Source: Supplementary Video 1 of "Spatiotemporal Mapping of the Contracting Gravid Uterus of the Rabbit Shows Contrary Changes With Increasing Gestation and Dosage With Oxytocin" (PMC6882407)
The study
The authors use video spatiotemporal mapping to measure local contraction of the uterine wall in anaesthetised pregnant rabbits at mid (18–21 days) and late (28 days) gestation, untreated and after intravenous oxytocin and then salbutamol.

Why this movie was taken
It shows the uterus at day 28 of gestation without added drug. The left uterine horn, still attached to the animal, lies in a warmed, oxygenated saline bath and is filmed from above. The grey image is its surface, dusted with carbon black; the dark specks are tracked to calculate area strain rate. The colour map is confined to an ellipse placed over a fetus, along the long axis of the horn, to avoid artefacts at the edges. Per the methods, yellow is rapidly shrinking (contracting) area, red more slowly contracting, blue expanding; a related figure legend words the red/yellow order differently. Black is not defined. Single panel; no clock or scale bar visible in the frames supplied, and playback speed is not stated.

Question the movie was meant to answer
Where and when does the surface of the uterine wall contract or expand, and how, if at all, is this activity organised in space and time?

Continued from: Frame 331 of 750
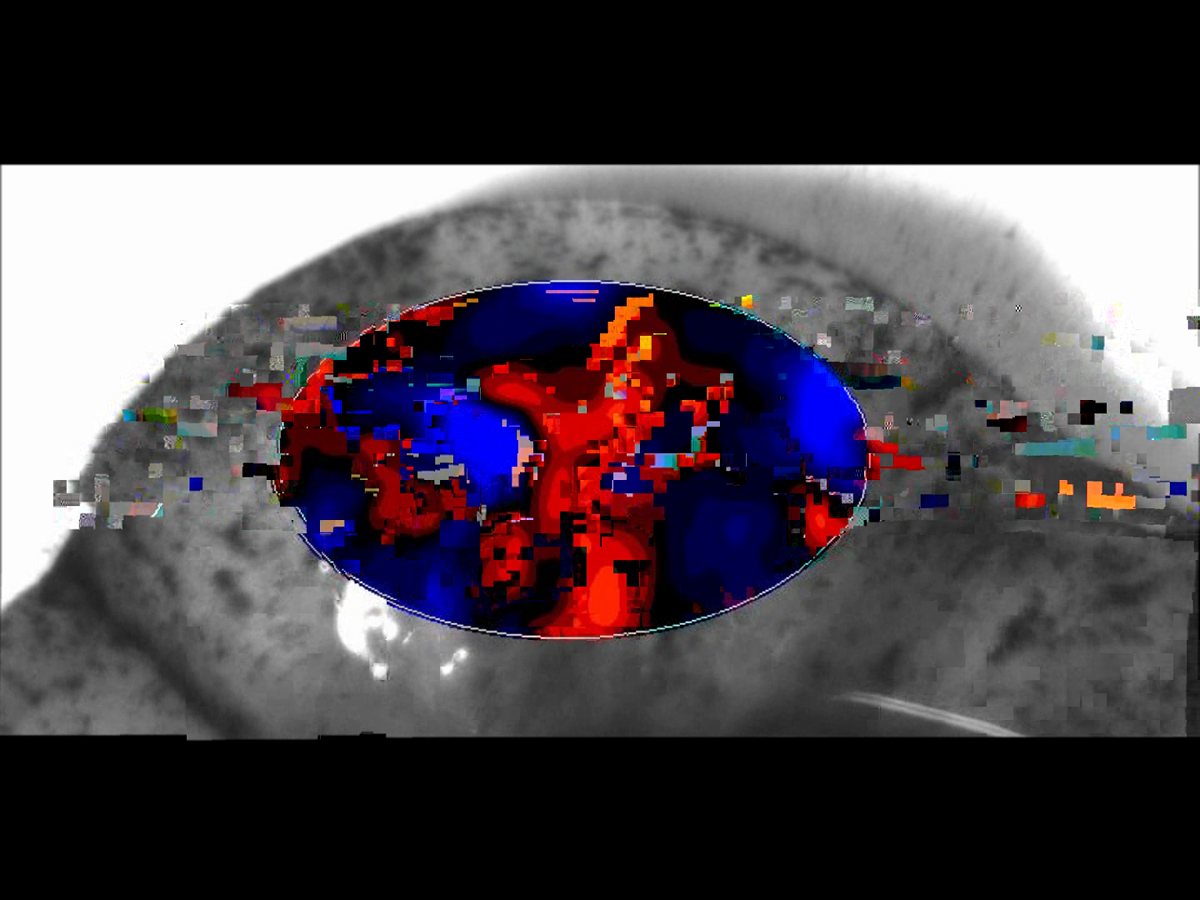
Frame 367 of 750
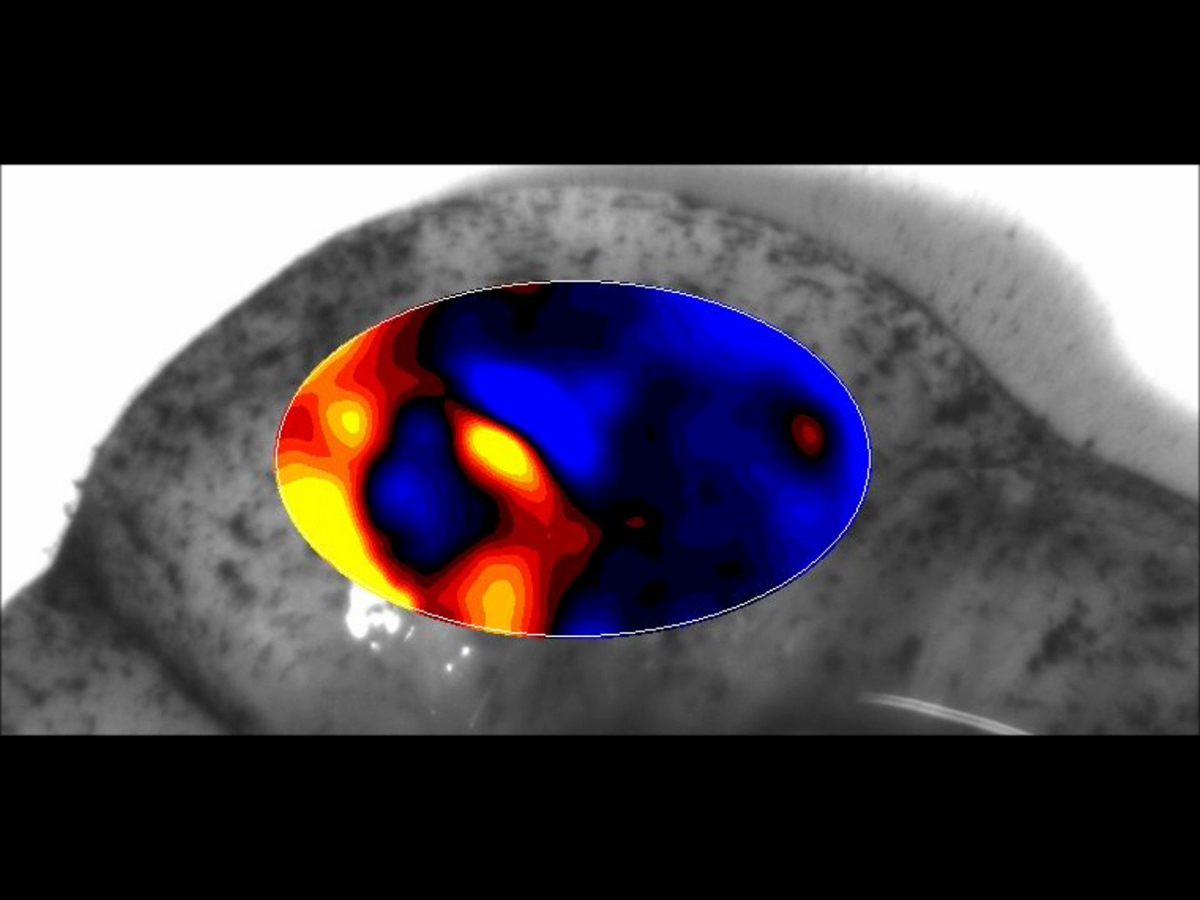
The muscle at the end nearest the glare starts a new bout of contraction while the far end keeps expanding, so the two ends are again in opposite phases. After the mid-horn band lost its upper part and most of the wall turned to expansion, shortening appeared along that end's margin as a strip across the horn. It then strengthened and extended along the margin to the glare-side edge. Its inner border barely advanced, suggesting that bundles there were recruited together, or that excitation arrived from beyond the ellipse, rather than that a wave crossed the mapped wall. Continuity with the whole end makes glare alone an unlikely cause.

The remnant of the mid-horn band persists on the glare side, and its inner portion strengthens into an oblique streak. The wall between it and the active end expands, probably relaxing or being stretched from both sides. The streak was square-edged beside intense expansion while the video was corrupted; both persist in clean video, which excludes corruption as their sole cause but not mistracking.

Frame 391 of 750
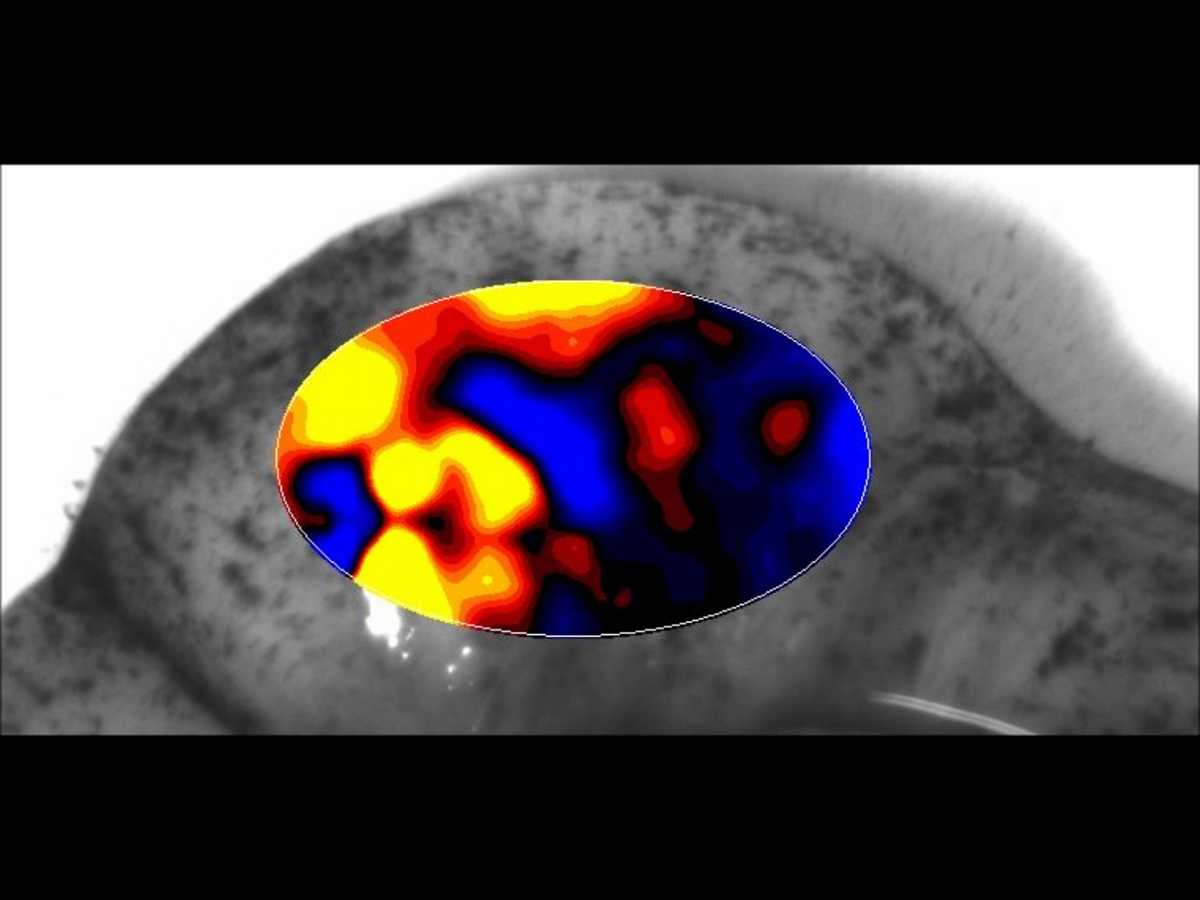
The active end now recruits muscle inward and along the long edge opposite the glare, while part of its own tip starts to relax or be stretched. Wall that was expanding between the end and the oblique streak has switched to shortening, so these separate contractions join into one uneven, fast-shortening area. Contraction does therefore advance from this end, later than my last note suggested. Behind it, expansion appears near the glare-side tip and grows, resembling the earlier short wave with its trailing relaxation, although this pocket began square-edged and may be partly mistracked.

Along the opposite edge, a faint patch links with the active end, then strengthens to a fast-shortening peak of its own. Conduction through longitudinal bundles could have triggered it, but the early separate patch also allows local firing, and horn rolling could contribute.

The streak's expanding partner persists between contracting regions, consistent with stretch or mistracking. Beyond it, slow-shortening islands appear, but the far end mostly still expands: recruitment is regional, not horn-wide.

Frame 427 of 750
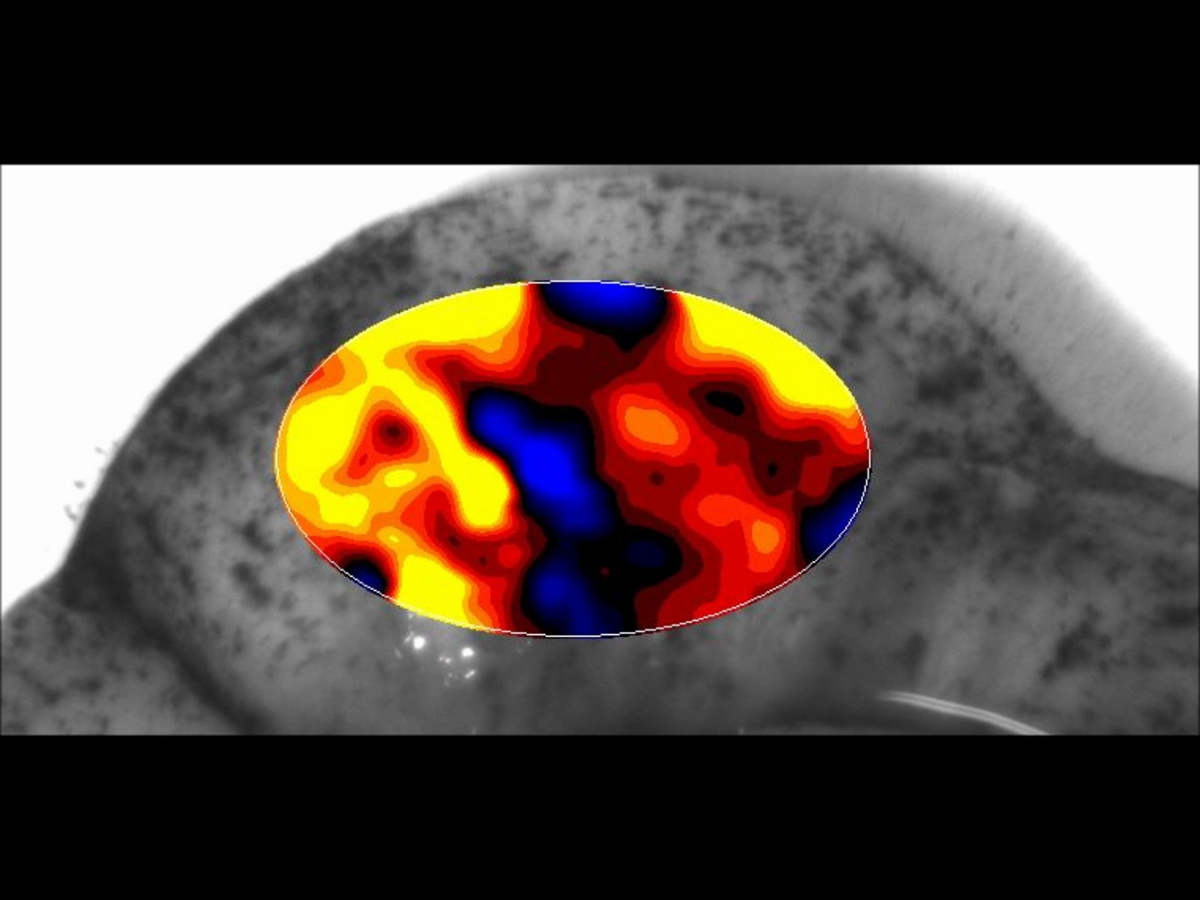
Contraction now involves most of the mapped wall, including the far half that had been expanding. There, slow-shortening islands enlarge, link to the long-edge contraction and strengthen. A separate fast-shortening site then appears farther along that edge and extends along it. Its first site keeps shortening at first, then weakens and expands, leaving strong contraction on either side. Excitation may have spread both ways along longitudinal bundles while muscle at the first site relaxed or was stretched. However, the second peak arose separately, so local firing or entry from beyond the ellipse remains possible, and horn rolling could contribute.

The active end shortens again across most of its tip, shrinking the expanding pocket to a remnant by the glare. This weakens my earlier reading of that pocket as relaxation trailing a wave.

The streak's expanding partner narrows but persists, with weakly expanding wall extending to the glare-side edge. Recruitment is therefore broader, probably through better-coupled bundles, but still uneven, with no single front crossing the horn.

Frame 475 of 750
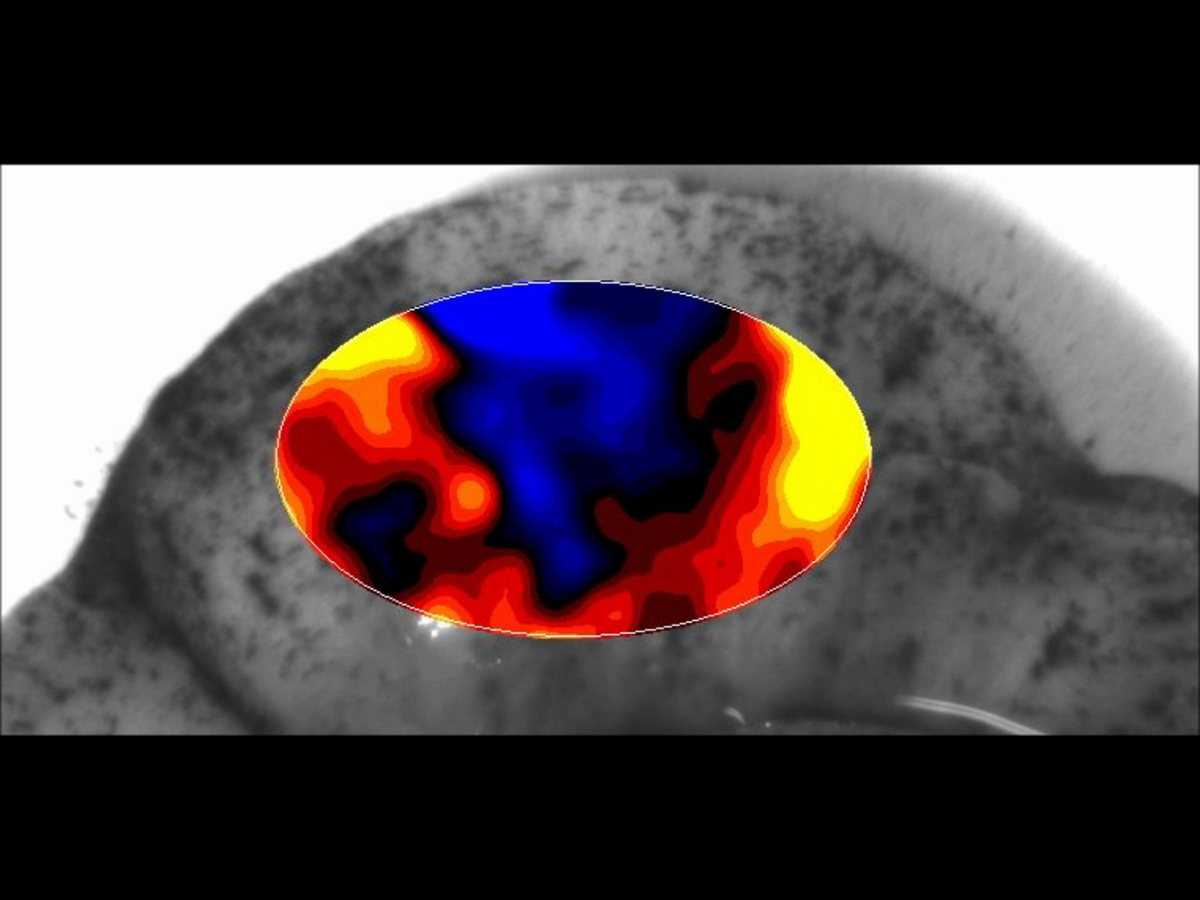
Muscle in the middle of the horn now relaxes or is stretched while contraction withdraws toward both ends. Expansion widens from the first long-edge site opposite the glare, merges with the streak's partner and fills the centre. Toward the far end, fast shortening moves along that edge and around the tip, replacing the expansion there as wall behind it stops shortening. That is a travelling contraction, probably conducted between coupled bundles, and it strengthens the case for spread from the first site, although horn rolling or entry from outside the ellipse remains possible. Toward the other end only the trailing side moves, because that muscle was already contracting; this end then weakens overall around a shifting pocket of expansion.

The streak ebbs, recovers, then shrinks to a spot. Because its partner has joined a broad, smooth expansion, mistracking alone now explains it less well. Slow shortening still links the ends along the glare-side edge, so both contract together around a yielding middle.

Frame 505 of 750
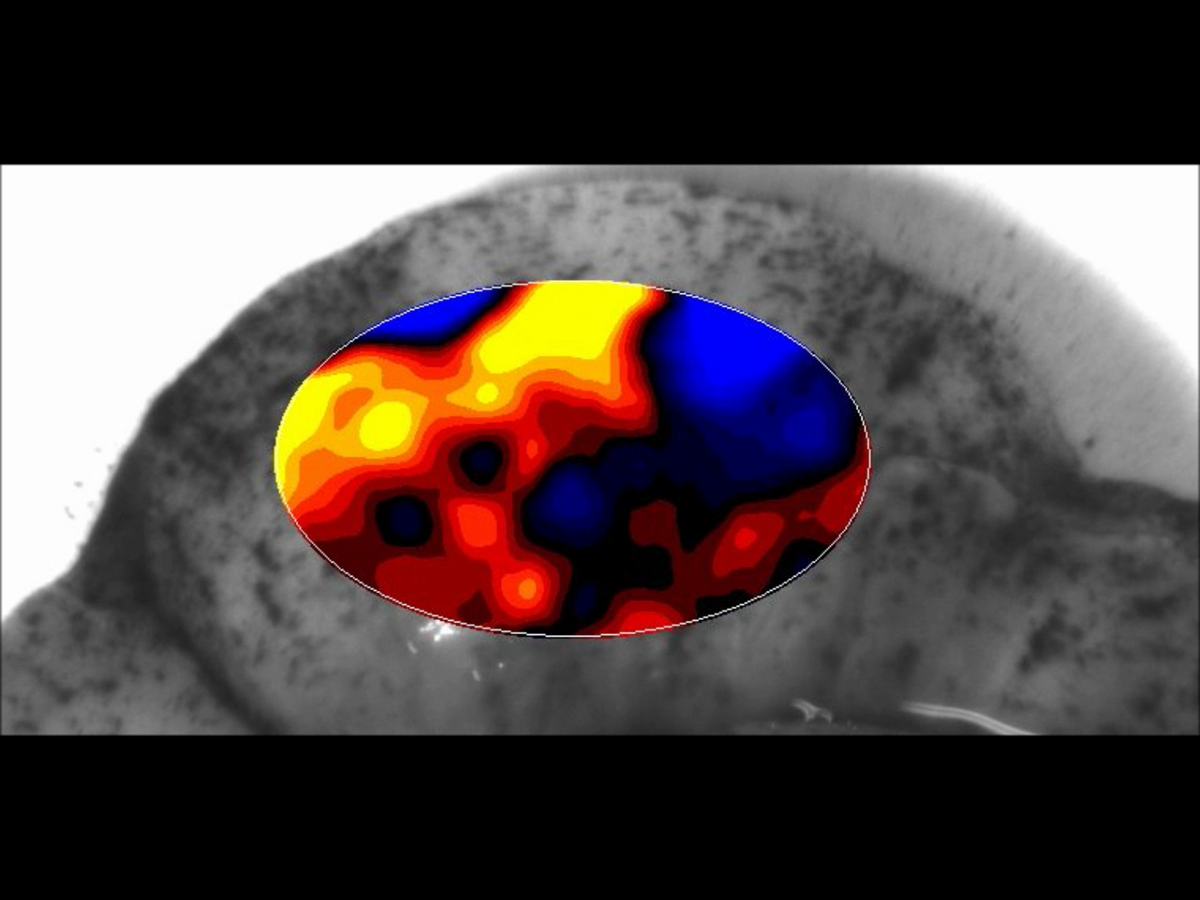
Muscle in the yielding middle starts a new bout of contraction along the long edge opposite the glare. After little change at first, expansion there slows, a small spot shortens within still-expanding wall, and it quickly becomes a fast-contracting patch. That isolated start suggests local firing in muscle that has regained excitability, although excitation could have entered from beyond the ellipse.

Weak shortening then appears inward of the patch and reaches out from the glare-side end. These areas meet and strengthen into an oblique band, probably as coupled bundles are recruited from both directions. The band's depth makes horn rolling alone less likely.

At the glare-side end, fast shortening shifts from the long edge toward the tip, with expansion taking its place, much as the earlier contraction travelled around the far tip. The far end's contraction shrinks to weak glare-side patches as strong expansion takes over, through relaxation or stretch by the new band. The two ends' joint contraction was therefore temporary.

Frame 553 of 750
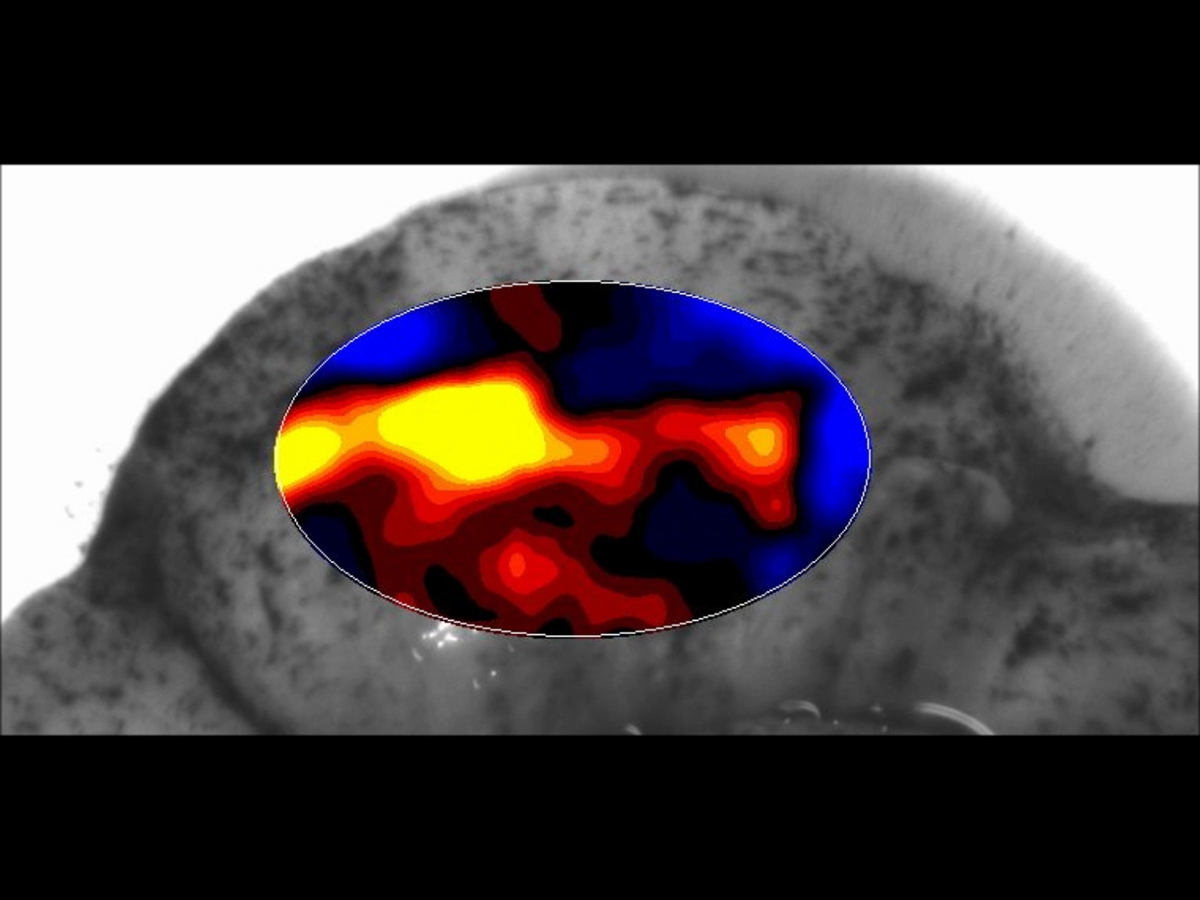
The new bout of contraction first unites, then withdraws from its starting edge and settles deeper in the wall, along the horn's axis. The long-edge patch and the glare-side end strengthen and fuse into one fast-shortening band, while weaker shortening spreads inward from it in broken fingers. The starting edge then narrows, weakens and mostly expands, leaving the strong core in the interior. Muscle recruited first probably relaxed first as calcium was cleared, while neighbouring bundles kept shortening. Contraction thus shifted around the horn's circumference as well as along it. A strong strip with expansion along the edge beside it is hard to explain by rolling alone.

The far end loses its last weak patches and expands broadly, through relaxation or stretch. Late on, a patch abruptly appears just short of its tip, joined to the core by weaker shortening. Fast conduction along longitudinal bundles could explain this, but so could local firing, and the patch's straight edge leaves mistracking possible.

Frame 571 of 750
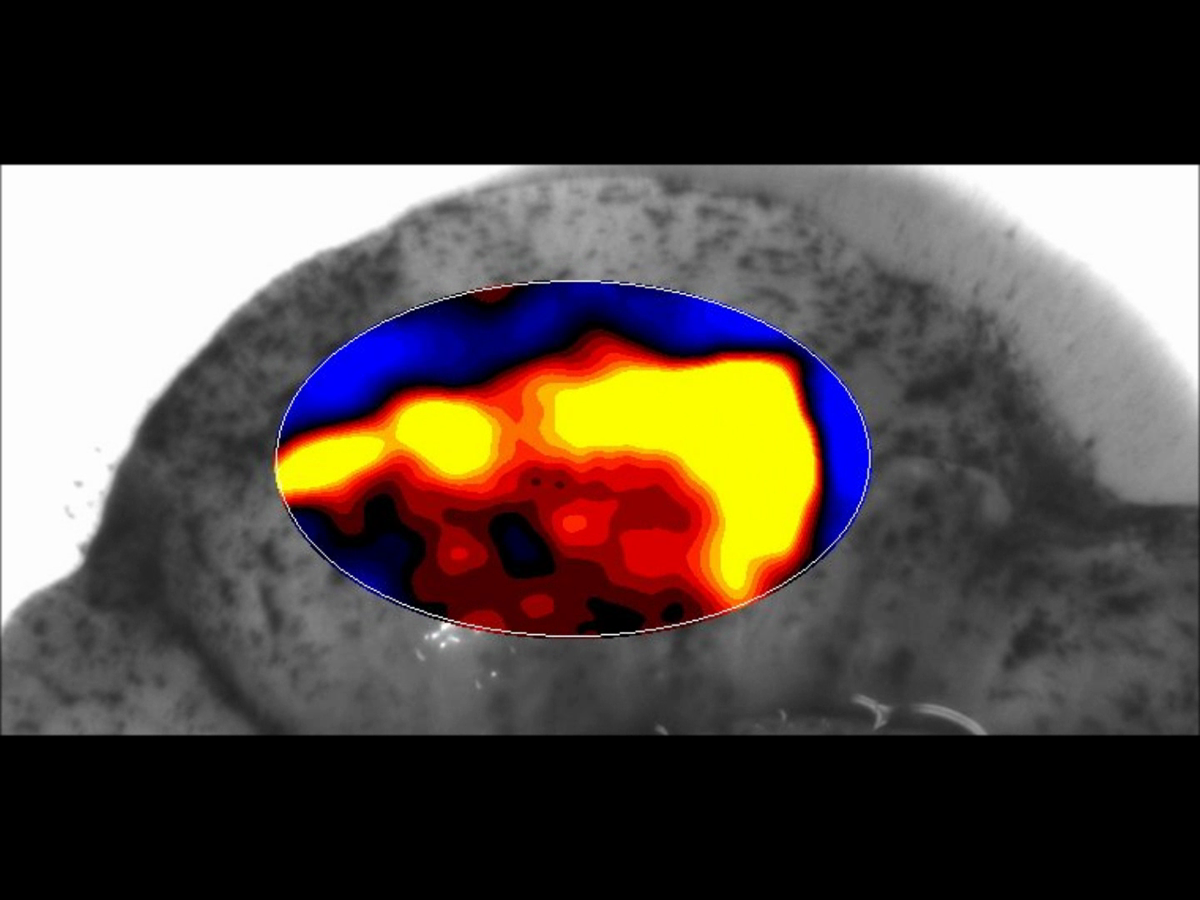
The muscle near the far tip becomes the strongest contraction, growing outward from the late patch itself. The patch strengthens, then extends back along the horn toward the older core and across it to the glare-side edge, meeting a small shortening patch there. This smooth growth makes mistracking, which I left open last time, an unlikely explanation for the whole patch.

The older core shrinks meanwhile, and the link between the two weakens before stronger shortening rejoins them. That order favours a second firing site over a front advancing from the core, although fast, unseen conduction could have triggered it. Spread in both directions probably reflects coupled longitudinal and circular bundles. Weak shortening also replaces most of the expanding pocket beside the new band.

At the glare-side end only a narrow fast strip survives; it dips, then recovers, while the muscle around it keeps slowing or expands. Contraction therefore reaches almost the full mapped length, but as a thin bridge at this end. The edge opposite the glare and the far tip still expand, through relaxation or stretch by the contracting band: broad recruitment, but not the whole circumference.

